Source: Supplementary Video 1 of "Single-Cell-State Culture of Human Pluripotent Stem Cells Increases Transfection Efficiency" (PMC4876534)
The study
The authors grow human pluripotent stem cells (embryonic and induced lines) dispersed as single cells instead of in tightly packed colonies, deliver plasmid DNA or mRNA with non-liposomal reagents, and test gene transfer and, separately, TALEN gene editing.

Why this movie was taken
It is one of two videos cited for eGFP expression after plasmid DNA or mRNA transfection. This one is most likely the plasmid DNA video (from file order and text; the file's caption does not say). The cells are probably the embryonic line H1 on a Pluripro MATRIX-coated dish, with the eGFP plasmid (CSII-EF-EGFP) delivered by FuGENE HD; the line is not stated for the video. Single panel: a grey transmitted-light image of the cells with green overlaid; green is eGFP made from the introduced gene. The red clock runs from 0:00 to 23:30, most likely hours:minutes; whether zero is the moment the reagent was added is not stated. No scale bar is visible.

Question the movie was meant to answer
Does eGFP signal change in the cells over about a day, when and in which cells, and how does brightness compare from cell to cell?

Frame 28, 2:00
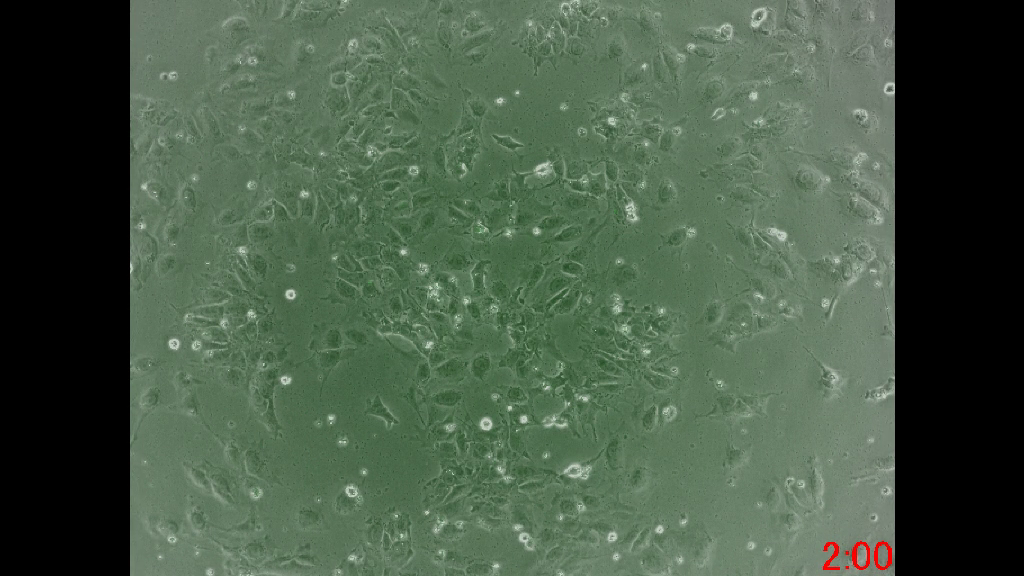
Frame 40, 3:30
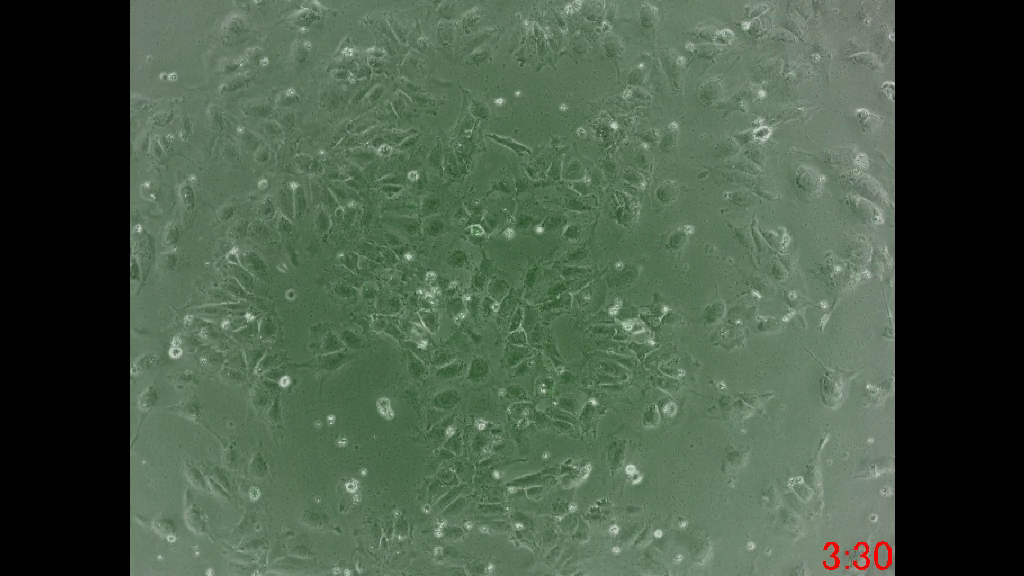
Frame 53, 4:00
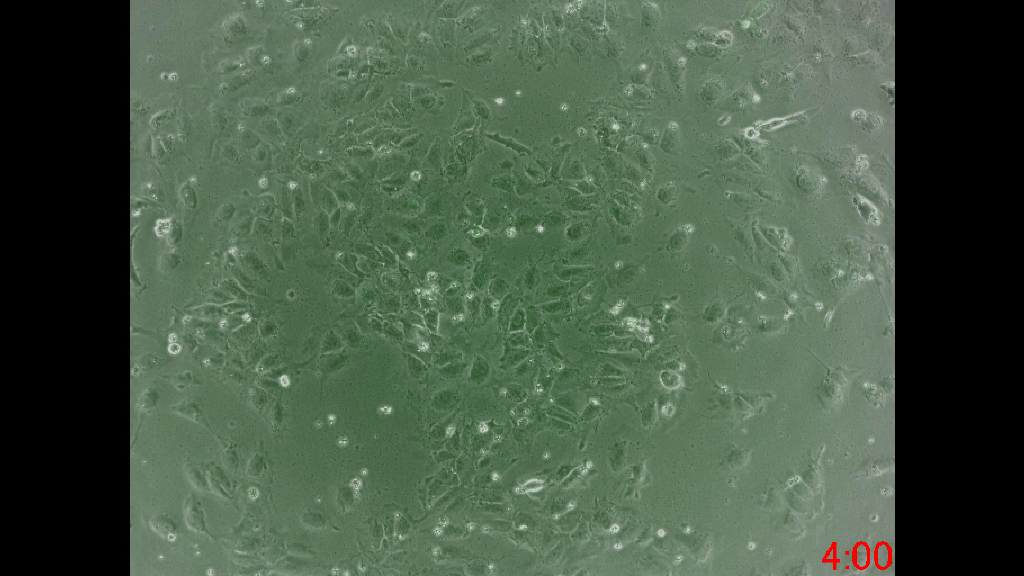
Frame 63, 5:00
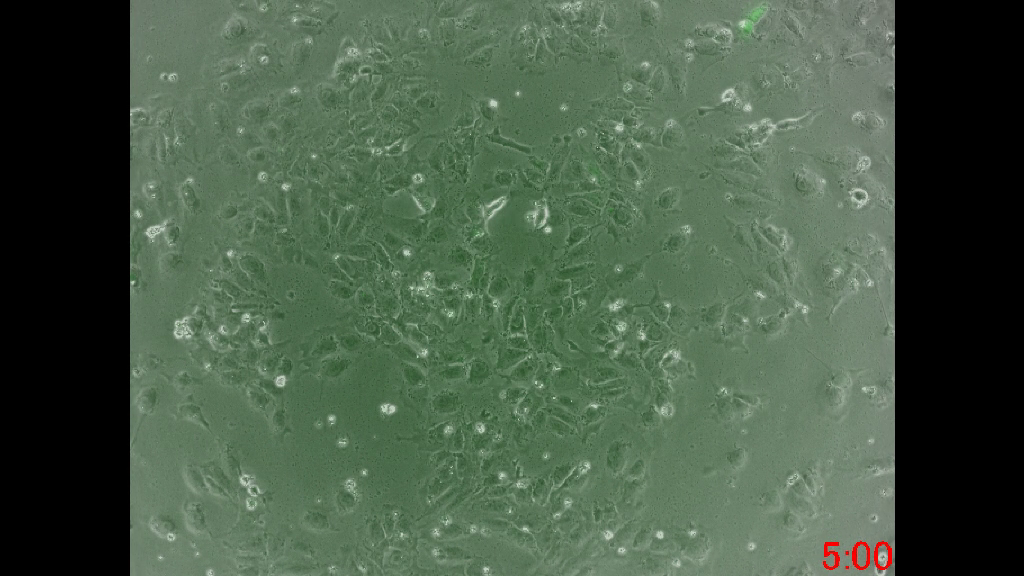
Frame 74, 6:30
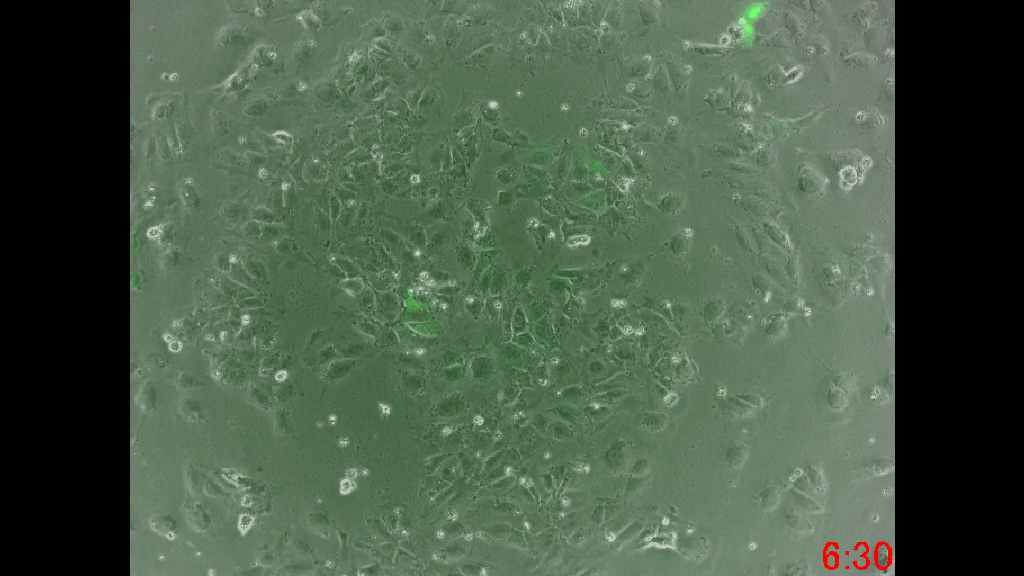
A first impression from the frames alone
Strong early expressors repeatedly appear as adjacent pairs with near-matched onset. Seen: four early bright sets are two touching or neighbouring cells that become positive within about the same 30-minute interval, while most cells around them stay dark. Known: plasmid trapped near chromosomes at mitosis can enter both daughter nuclei, and EF1α-driven plasmid has been reported to express after mitosis in both daughters (PMC8776997, cited in the notes). Inference: the unit of successful transfection here may be a mother cell, so much of the apparent patchiness is lineage. Only the first pair has a visible likely parental division, about two hours before faint signal. The alternative is that neighbours share a local dose of complexes.

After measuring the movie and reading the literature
Stem cells often glow soon after dividing
In one movie of human stem cells given a plasmid for a green protein, close neighbours often start to glow within half an hour of each other, and 47 of 70 glow onsets follow a likely cell division nearby by one to four hours, but whether the paired cells are sisters was not shown.

The first reader proposed that early bright pairs are sister cells, so that the unit of plasmid transfection is a dividing mother. The decisive test, sisters against equally close non-sisters, cannot be run without a nuclear marker. Its proximity proxy came out null: 8 of 30 close pairs sharing a detected division start within 30 min of each other, against 8 of 20 that do not (p=0.56), and 8 of 19 against 5 of 13 after removing track fragments. Sisterhood therefore remains an inference.

The pairs themselves are real. Four of 4 named pairs become green in near synchrony between about 4 and 8.5 h, and at least two more do so. After fragment removal, 13 of 32 cell pairs under 35 px start within 30 min (41%, shuffled 18%, p=0.004), and 7 of 10 by 9 h; at 35-60 px there is no excess (8 of 55). Pairing is not the rule: 39 of 58 onset groups are single, and early sites are not specially clustered.

The stronger result is what happens before the glow. A transient rounding, mostly divisions but with some debris, occurs within 25 px 1-4 h before 47 of 70 onsets (67%, shuffled times 41%, p=0.001), with a median lag of 2.5 h. By eye, unblinded, about 18 of 24 early bright sites show it. Of the four named pairs, one has a clear parental division, one a plausible one, one doubtful flecks and one none. Division is not sufficient: 35 of 64 early events are followed by no onset in that window, 18 by one and 11 by two or more.

Video 2, probably mRNA, shows no division excess (3.6% of 247 onsets against 4.9%) and only weak pair synchrony (58 of 294, p=0.065). With equal detector sensitivity the plasmid-sized effect should have been found, but fewer events are detected there, so this contrast supports and does not prove.

Seen: synchronous close pairs and divisions before onset, in one movie. Untested: plasmid entering the nucleus at mitosis, and lineage; shared local dose remains a serious rival.

The biology is known. HeLa cells express plasmid a median 150 min after chromosome segregation, usually in both daughters (PMC8776997); CHO and HEK cells behave similarly (PMC11969153). The source paper suggests cell-cycle stage as the cause of heterogeneity, but none of its figures measures it. What is left as new is the cell type.

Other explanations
1. Neighbours share a local dose of complexes (about 30% as main cause of pairing; likely contributes). For: shared-division comparison null; left-central pair has no visible division. Against: synchrony gone at 35-60 px (8 of 55), and dose alone does not predict a division 2.5 h before onset. The isolated 60-100 px excess in bright cells (p=0.048) would fit a wider patch but is one of many tests.

2. Local density or chance (about 10%). For: early sites no more clustered than all sites; 39 of 58 groups single. Against: shuffling onset times keeps positions, and p is still 0.003-0.004 after fragment removal.

3. Tracking or display artefact (about 5%). Green saturates and tracks fragment. Against: removing 8 suspect tracks strengthens the pairing and keeps the division link; named pairs were checked by eye.

4. Divisions simply common or rising with time at these sites. Against: onset times shuffled among the same sites give 41% against 67%.

5. Cells become more visible on re-spreading after division. Slow rise of green over hours argues against it; not excluded for flat cells.

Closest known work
Nearest: PMC8776997 (passages opened). HeLa and U2OS, EF1a-driven RFP plasmid, non-liposomal reagent: expression after mitosis, 2-5 h after chromosome segregation (median 150 min, n=594), usually comparable in both daughters; late ones often in one only. Same: order and delay (2.5 h here). Differs: plasmid imaged directly, chromosomes stained, nocodazole block. Left as new here: only the cell type (human pluripotent stem cells), with a plasmid and a probable mRNA movie side by side.

PMC11969153 (passages opened): CHO and HEK cells; rhodamine-labelled eGFP plasmid disperses at division, both daughters then express. Same: expression after division. Differs: cell lines, labelled DNA.

PMC4876534 (source, opened): proposes cell-cycle dependence in human pluripotent cells without measuring it.

Six literature searches in all, titles and abstracts only, gave no such time-lapse in human pluripotent stem cells.

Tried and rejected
Early sites against random subsets: no clustering. Shared-division against other close pairs: null in all, early and filtered sets. Bright cells only: 7 of 22, p=0.07; an unexpected excess at 60-100 px, p=0.048. Forward test: 35 of 64 events without onset. Video 2: one threshold gave a weak pre-onset excess (11.7% against 9.1%, p=0.03), the other not (p=0.16); absent in the harmonised runs at two event thresholds. Video 2 events are detected at about 4 against 15 per hour, so equal sensitivity is not shown. Sister brightness not measured because green saturates; lineage tracking not possible.

